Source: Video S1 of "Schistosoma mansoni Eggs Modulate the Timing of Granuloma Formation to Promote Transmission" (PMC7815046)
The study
The authors put eggs of the parasitic flatworm S. mansoni, or egg-sized beads, into the hindbrain ventricle (a fluid-filled, epithelium-lined cavity) of transparent zebrafish larvae, and study how immune cells respond.

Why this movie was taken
It documents the implantation method. Larvae are 30 h post fertilization, anaesthetised with tricaine in a medium that prevents egg hatching. The tools are a pulled, double-bevelled, wide-bore glass capillary needle (CAIN) on a micromanipulator and a vacuum-assisted probe (VAMP) for holding the larva. Mature eggs are more than 50 µm across. The view appears to be a single low-magnification transmitted-light panel without fluorescent markers; the picture is very dark at the start and end. Fish line, scale, frame interval and playback speed are not given, and many frames are repeats. The file was matched to Video S1 by its caption text and file order.

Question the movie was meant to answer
How are the needle, egg and larva handled during the procedure, and where does the egg end up?

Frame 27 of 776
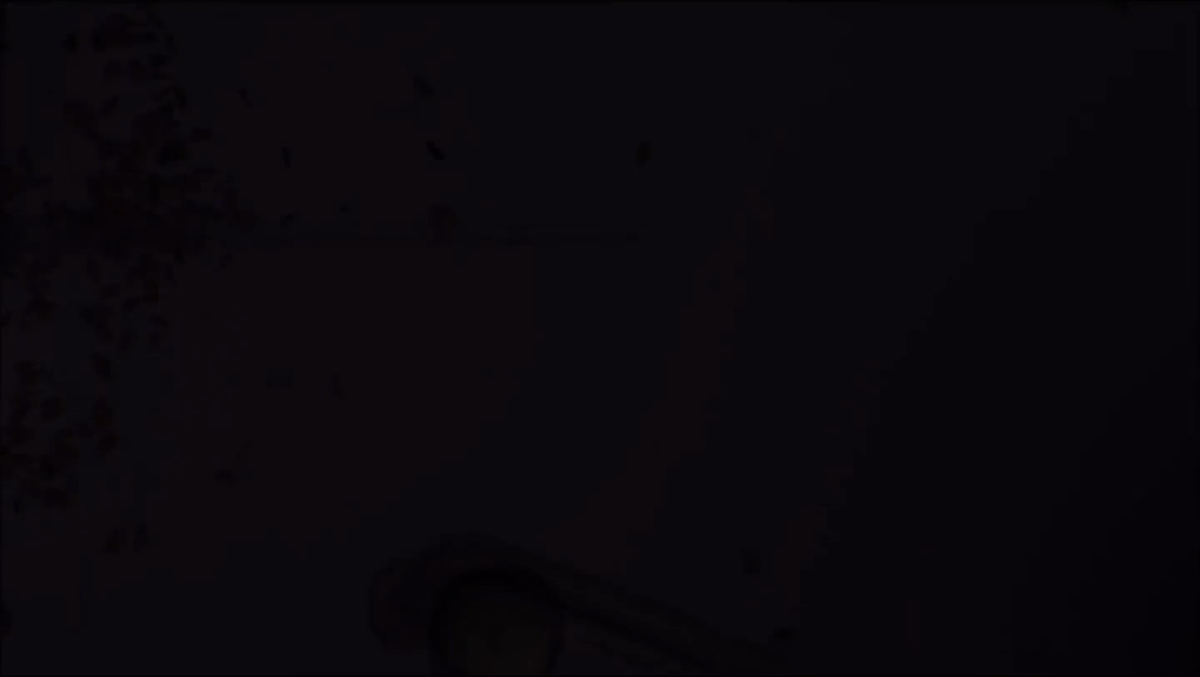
Two animals are being brought together here: a zebrafish larva and the eggs of a parasitic fluke. In mammalian infection, a mature *S. mansoni* egg holds a living miracidium inside a tough, cross-linked protein shell. Eggs lodged in tissue release antigens through the shell, and macrophages wall them off in a granuloma. At 30 h the larva still lives on its yolk and, as known from other work, has working macrophages and neutrophils but no mature lymphocytes, so its response would be innate. Its hindbrain ventricle is a fluid-filled cavity that normally holds few macrophages, which makes newly recruited cells easy to recognise later. Placing an egg or an inert bead there asks whether immune cells respond to the egg's products or merely to a large foreign body.

For now the two are still apart. The larva lies with its head curved over the round yolk and its trunk extending behind, and the brain cavity cannot be resolved. Dozens of small, dark oval bodies, most likely the eggs, are clustered away from it, with a few scattered singly. A thin, straight shaft running out from the cluster is probably the capillary needle; one body lies along it, but whether it is loaded is unclear. No implantation is visible, and unlabelled immune cells could not be seen at this magnification.

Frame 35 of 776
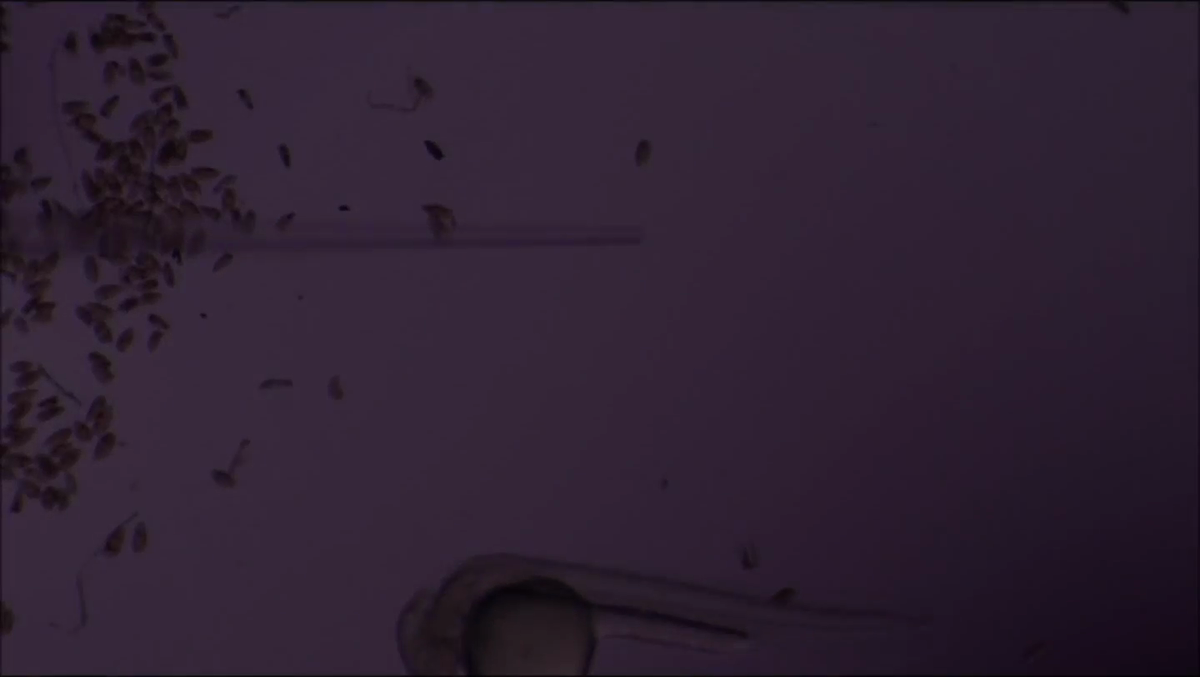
The larva is being repositioned from outside and shows no swimming of its own. A dark, thick rod, probably the VAMP, briefly meets the tail and then withdraws. The body shifts slightly and lies straighter, with the tail exposed behind the yolk extension. The lack of any visible coil or tail flick after contact fits tricaine, which blocks the voltage-gated sodium channels needed for the touch-evoked escape. A still animal should limit tearing when the ventricle is pierced, though the ventricle is not resolved here.

The clearer view supports calling the oval bodies eggs: many are tapered and brown, and none is seen releasing a miracidium. A few are much darker, perhaps dead or degenerating. The needle is now plainly a hollow capillary with a bore of roughly egg width. The egg beside its shaft stays put, and none is evident inside the exposed distal lumen, so it looks unloaded. Neither egg nor needle has reached the larva.

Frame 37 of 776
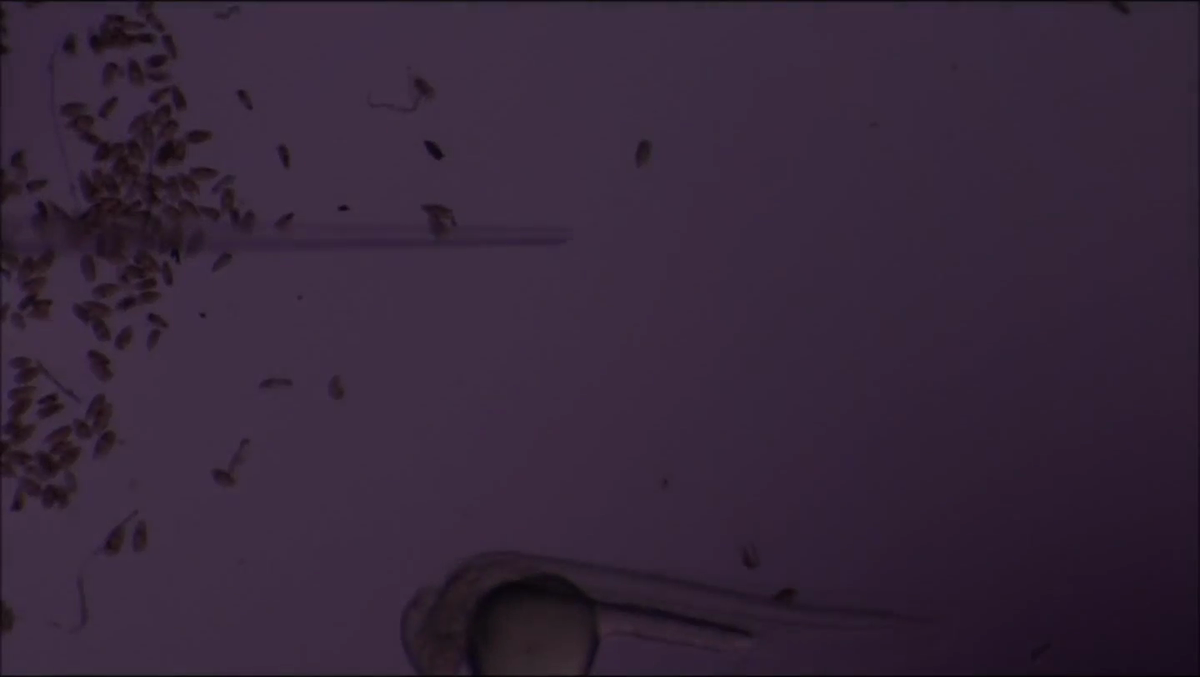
The eggs remain passive, intact cargo while the needle draws back toward their cluster by about two and a half egg lengths. The egg beside the shaft does not follow it, and neighbouring eggs are not dragged, so that egg is neither loaded nor stuck to the glass; the shaft probably lies slightly above the eggs. The retreat may clear room for the larva or line up the bore for picking up an egg; no egg has visibly entered it.

No egg visibly opens. In other work, falling osmolarity on reaching fresh water activates the miracidium and triggers hatching. Fish medium is itself dilute, so the hatch-blocking medium, probably by keeping osmolarity high, should hold each miracidium in its shell. That matters because a later immune response should then be to a shelled egg, not a free larva.

The zebrafish larva keeps its position and posture, consistent with continued anaesthesia, and remains untouched by the needle.

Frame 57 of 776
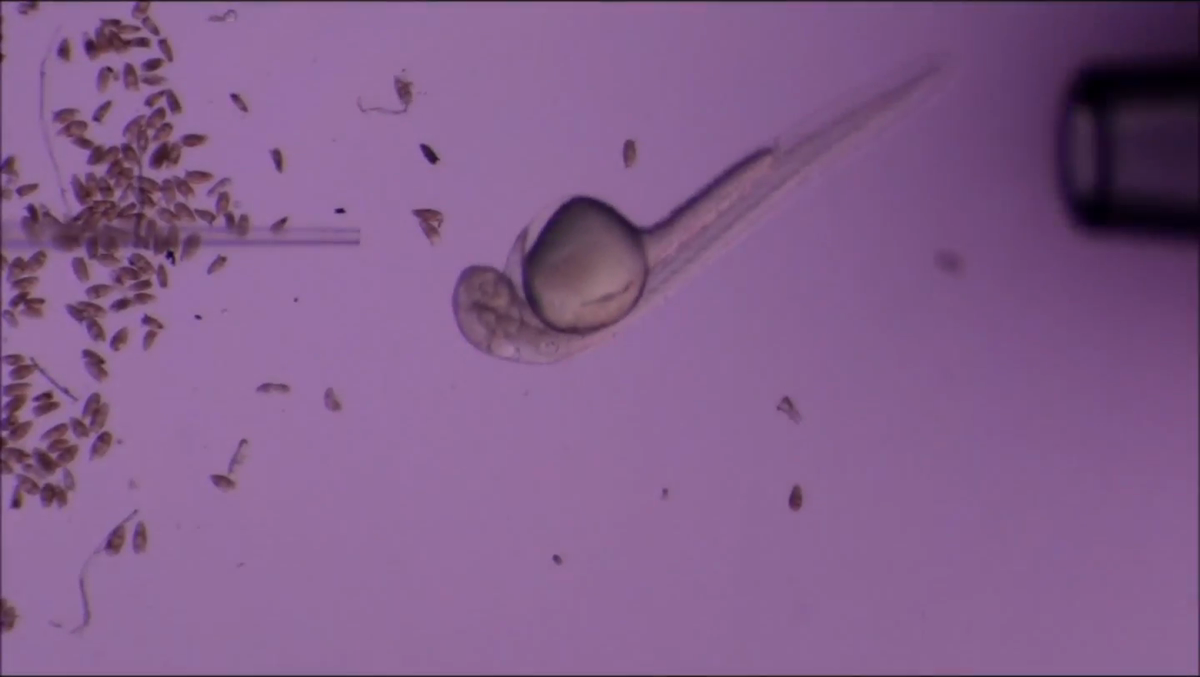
The larva has been carried to the needle and rolled onto its other flank by the VAMP, with no visible movement of its own. The VAMP, now clearly a wide hollow tube rather than a rod, takes in the tail and part of the trunk, presumably by gentle suction, brings the body toward the eggs and then lets go. The tail emerges straight and the yolk stays round with no visible leak, so handling by the tail seems to have spared the yolk and head. The absence of any coil during or after this stronger stimulus adds to the case for effective anaesthesia.

The head still points toward the egg cluster, but the back and yolk have changed sides, so the opposite flank now faces the viewer. The folded brain and what is probably the otic vesicle are visible; the hindbrain ventricle should lie dorsal to that vesicle, though its lumen is not resolved.

The needle has withdrawn past the egg once beside it, confirming that egg was never loaded. Near the tube mouth a blurred, egg-sized body now hangs above the dish, probably an egg swept up or expelled by the VAMP's flow. No implantation has occurred.

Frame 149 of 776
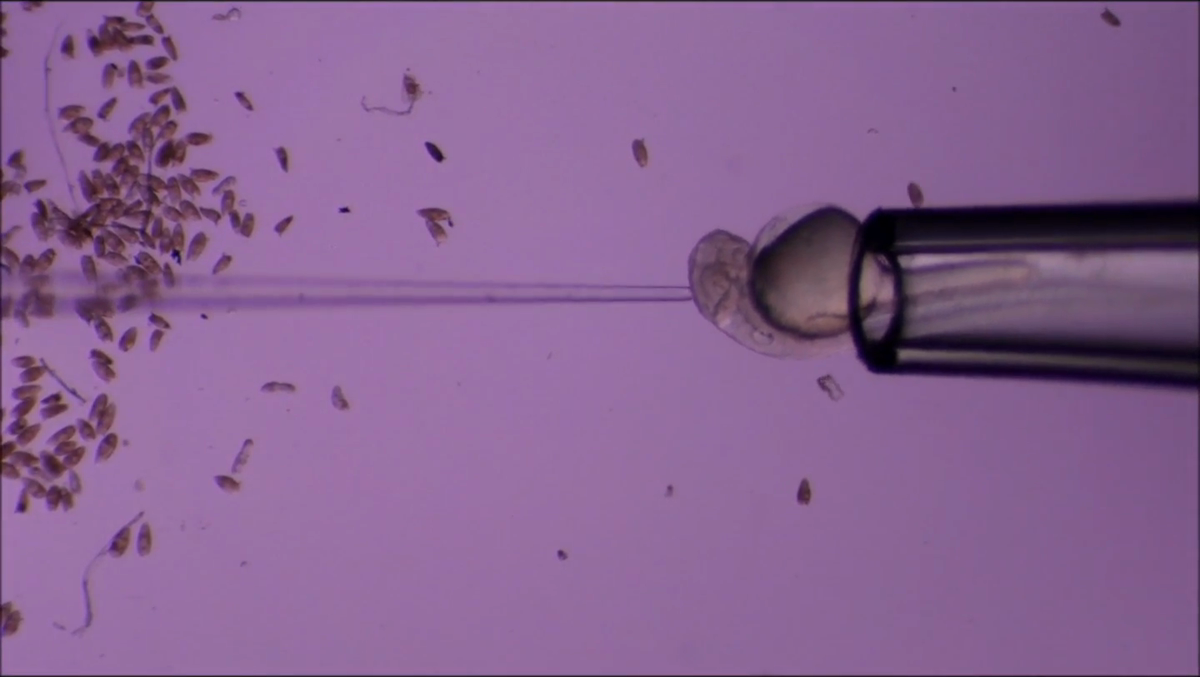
The VAMP now anchors the larva so that its head can meet the needle. Suction draws the tail and trunk into the tube, and the large yolk cell is too wide to follow, so it seats against the mouth like a plug and leaves the head free. The yolk is slightly pulled out of round, but no leak is visible, suggesting that its surface layers withstand the pull. The trunk stays straight inside the tube, again consistent with anaesthesia. The suspended egg-sized body sinks into focus as a shelled egg and is drawn up to the outside of the tube near its mouth, so flow into the VAMP probably continues past the yolk.

The needle advances and is re-aimed at the head, then holds nearly still while the VAMP brings the larva onto it. Its tip meets the outer curve of the brain, probably around the midbrain or front of the hindbrain. From there it could reach the ventricle, whose thin epithelial roof should be easier to pierce than solid brain. Whether it has broken the skin is unclear.

No egg is visible in the exposed bore, so this is probably an opening incision made before loading, as in related egg-implantation work (PMC7845976).

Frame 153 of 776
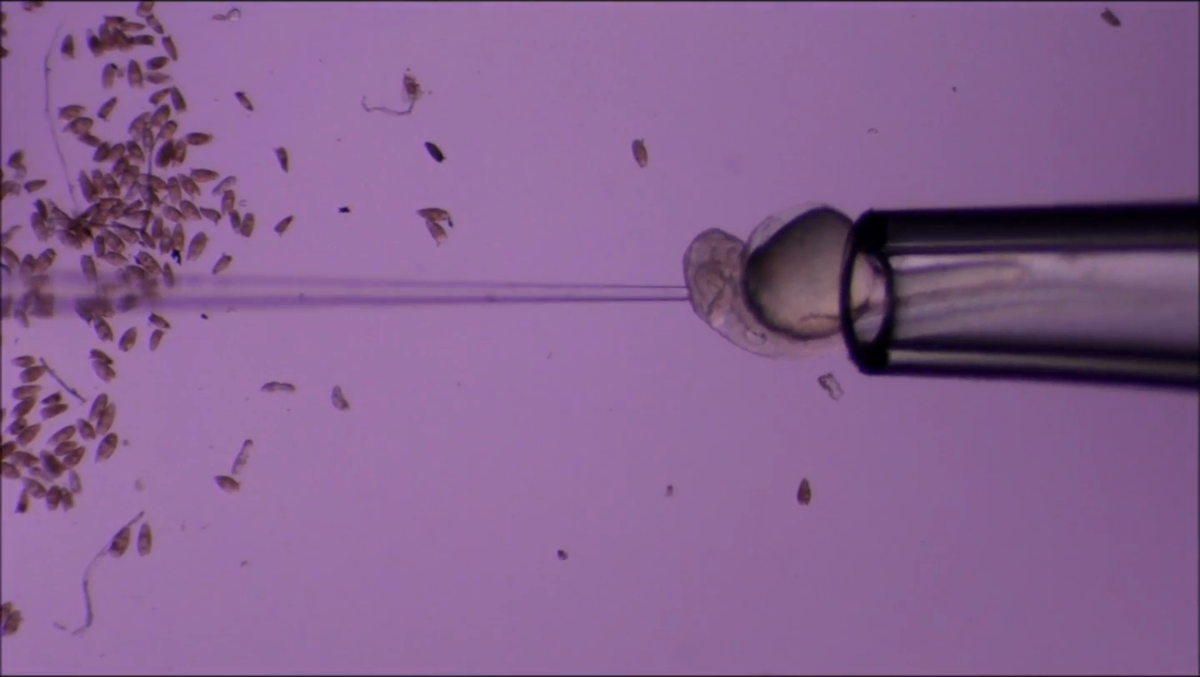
The larva's head is being pressed a little further onto the stationary needle. The VAMP carries the larva forward by roughly half an egg width, while fixed marks on the needle shaft do not move. The head advances slightly less than the VAMP mouth, so the soft head and yolk are probably taking up some of the push as compression. The exposed shaft shortens slightly, either because the tip has begun to enter or because it is just hidden at the curved head margin.

At this age, from other work, the skin is only two cell layers thick, yet its junctions and the basement membrane beneath let it stretch before it tears. No dent, rupture or escaping material is visible, so a breach of skin or ventricle cannot be claimed. The yolk stays intact and the trunk does not bend, so anaesthesia still appears to hold. No egg is seen in the needle's exposed bore, and none has been delivered. The stray egg beside the VAMP slips out of sight behind the tube wall, again suggesting a pull toward its mouth.

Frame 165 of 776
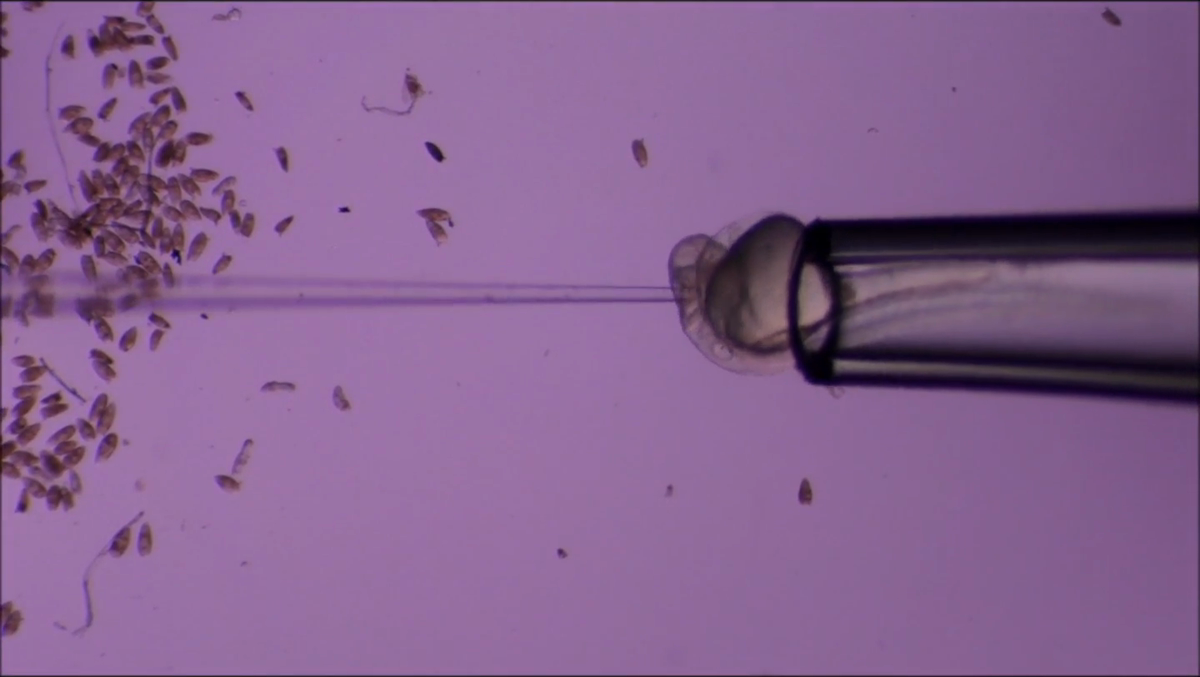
The larva's head is now clearly being squeezed between the stationary needle and the VAMP. The VAMP comes forward in two quick steps with a near-pause between them, almost two egg lengths in all, while the front of the head advances only about half an egg length. The difference is taken up by the head flattening against the yolk and by the yolk settling deeper into the tube mouth; some turning of the head could add to the apparent shortening.

During the first step the yolk seats deeper and the trunk bows inside the tube, while a dark body appears just inside the mouth, wedged between yolk and trunk. It is probably the stray egg, drawn in past the yolk by suction. The trunk keeps its new shape without twitching, so the bend looks passive. No yolk leak is visible.

This strengthens the compression suggested earlier. Soft brain and skin probably deform until force at the bevel exceeds the skin's strength. The head edge now covers slightly more of the needle, which fits early entry, but the tip could instead lie over or under the head, so puncture is not established. The needle's exposed bore still shows no egg.

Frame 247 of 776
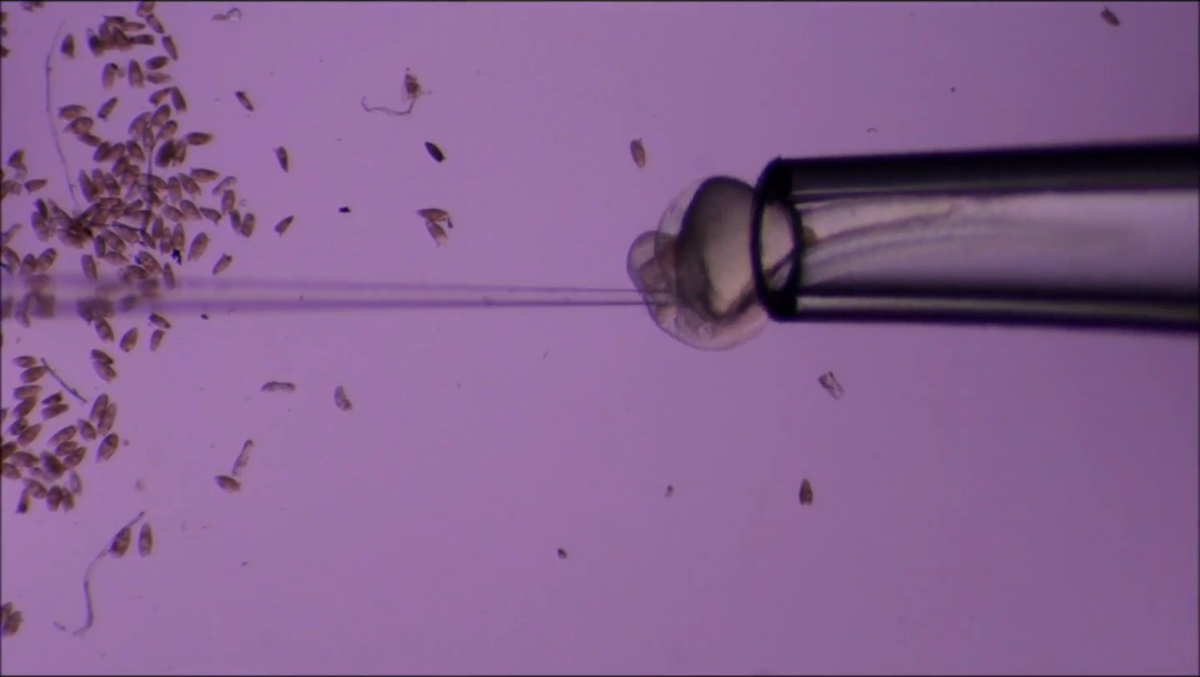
The larva's skin has probably given way to the needle. The VAMP first shifts sideways, then drives the larva onto the nearly stationary needle, flattening the head and yolk further. Then the front of the head slips forward by about a third of an egg length while the VAMP stands still, and its rounded shape begins to return. That fits stretched skin and brain recoiling once the bevel cuts through, although tissue slipping past the tip could look similar.

The VAMP next backs off by about one egg length and swings sideways by about two. The yolk end follows, but the head barely moves and pivots around the needle, which supports a tip lodged in tissue. The shaft can now be traced inside the head outline near the probable otic vesicle, and the head front has passed more than two egg lengths beyond the place where it first met the tip. The hindbrain is therefore a plausible target, but entry into the ventricle is not resolved.

The yolk regains its rounder form without a visible leak, and the trunk does not twitch. No egg is evident in the exposed bore, which still fits an opening incision before loading.

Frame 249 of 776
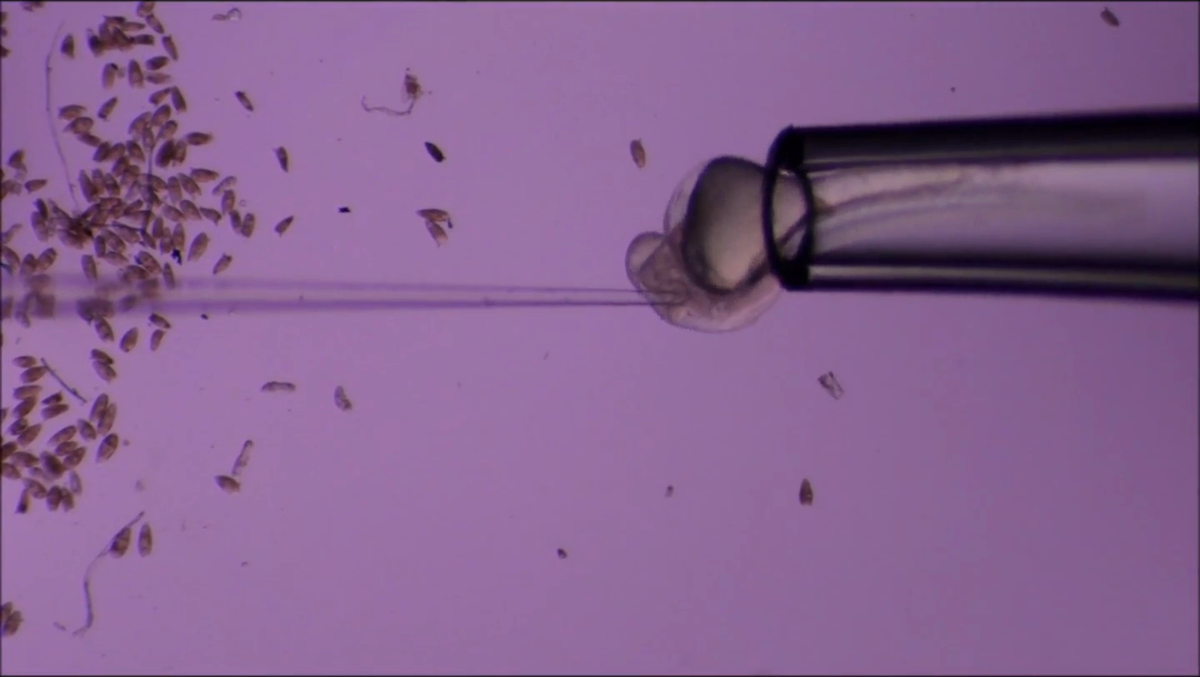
The larva's head is still held by the needle while the VAMP swings the rest of the body around it. The tube mouth moves sideways by about one more egg length and draws back by less than half, continuing the earlier sweep. The yolk follows only part of the way, while the front of the head and the needle shaft stay almost fixed. A free head should have been carried off the shaft, so this strengthens the case that the bevel is lodged in tissue near the probable otic vesicle. Pinning against the outside of the head is less likely but not excluded.

The swing probably re-aims the larva, or may work the cut wider; the frames cannot separate these. The trunk travels with the tube and keeps its passive curve, and the yolk shows no leak. Ventricle entry remains unresolved, and no egg is evident in the exposed bore.

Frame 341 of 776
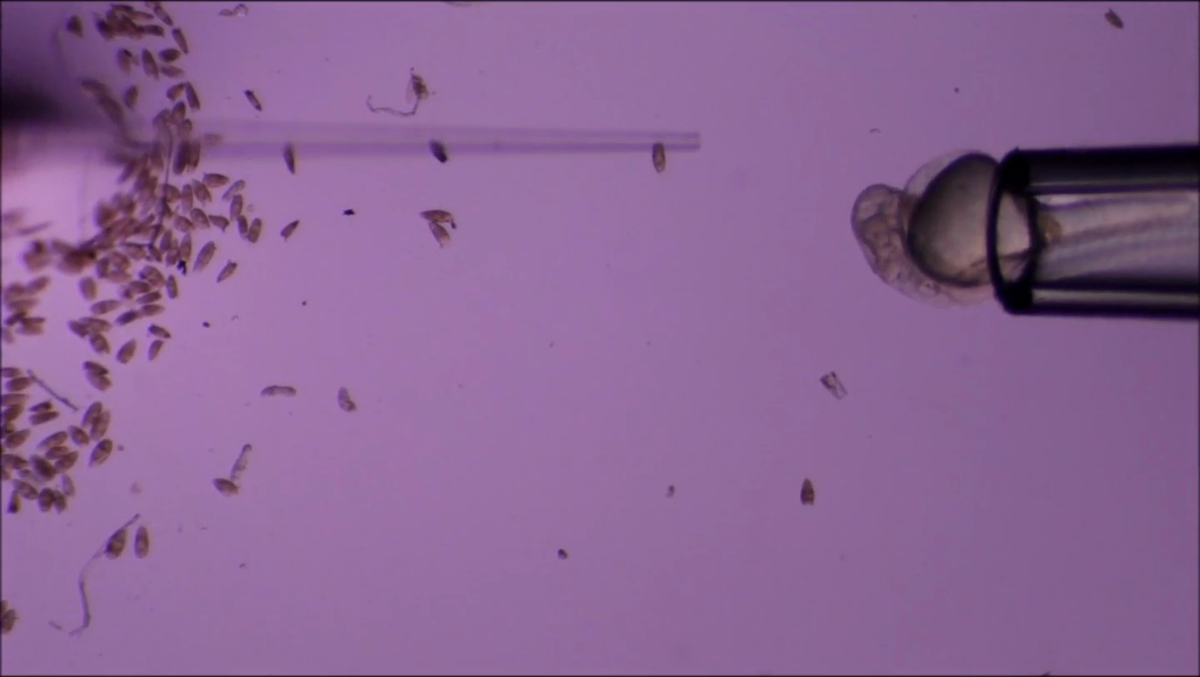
The larva is first worked much deeper onto the needle, then comes off it without an egg, leaving an opening that is probably ready to receive one. The VAMP swings a little further and drives forward until about four egg lengths of glass overlap the head. The forebrain slides along the shaft, and the mouth reaches the rear of the head near its dorsal margin, where the hindbrain ventricle should lie. This depth without fresh flattening supports penetration, although a shaft passing over or under the tissue is not excluded. The VAMP then draws straight back and the head slides free of the nearly stationary glass. The brain folds regain a rounded profile, so the squeezing was largely elastic. The yolk shows no leak and the trunk stays still; the cut itself is not resolved.

In other zebrafish wounds, damaged epithelium releases hydrogen peroxide and ATP within minutes, drawing in leukocytes. The wound alone could therefore recruit cells, which is why bead implants are a useful control.

The needle then moves sideways to a lone egg, probably for loading. That egg was displaced slightly earlier, as the larva passed nearby, but now lies still beside the shaft near its tip, not visibly inside the bore.

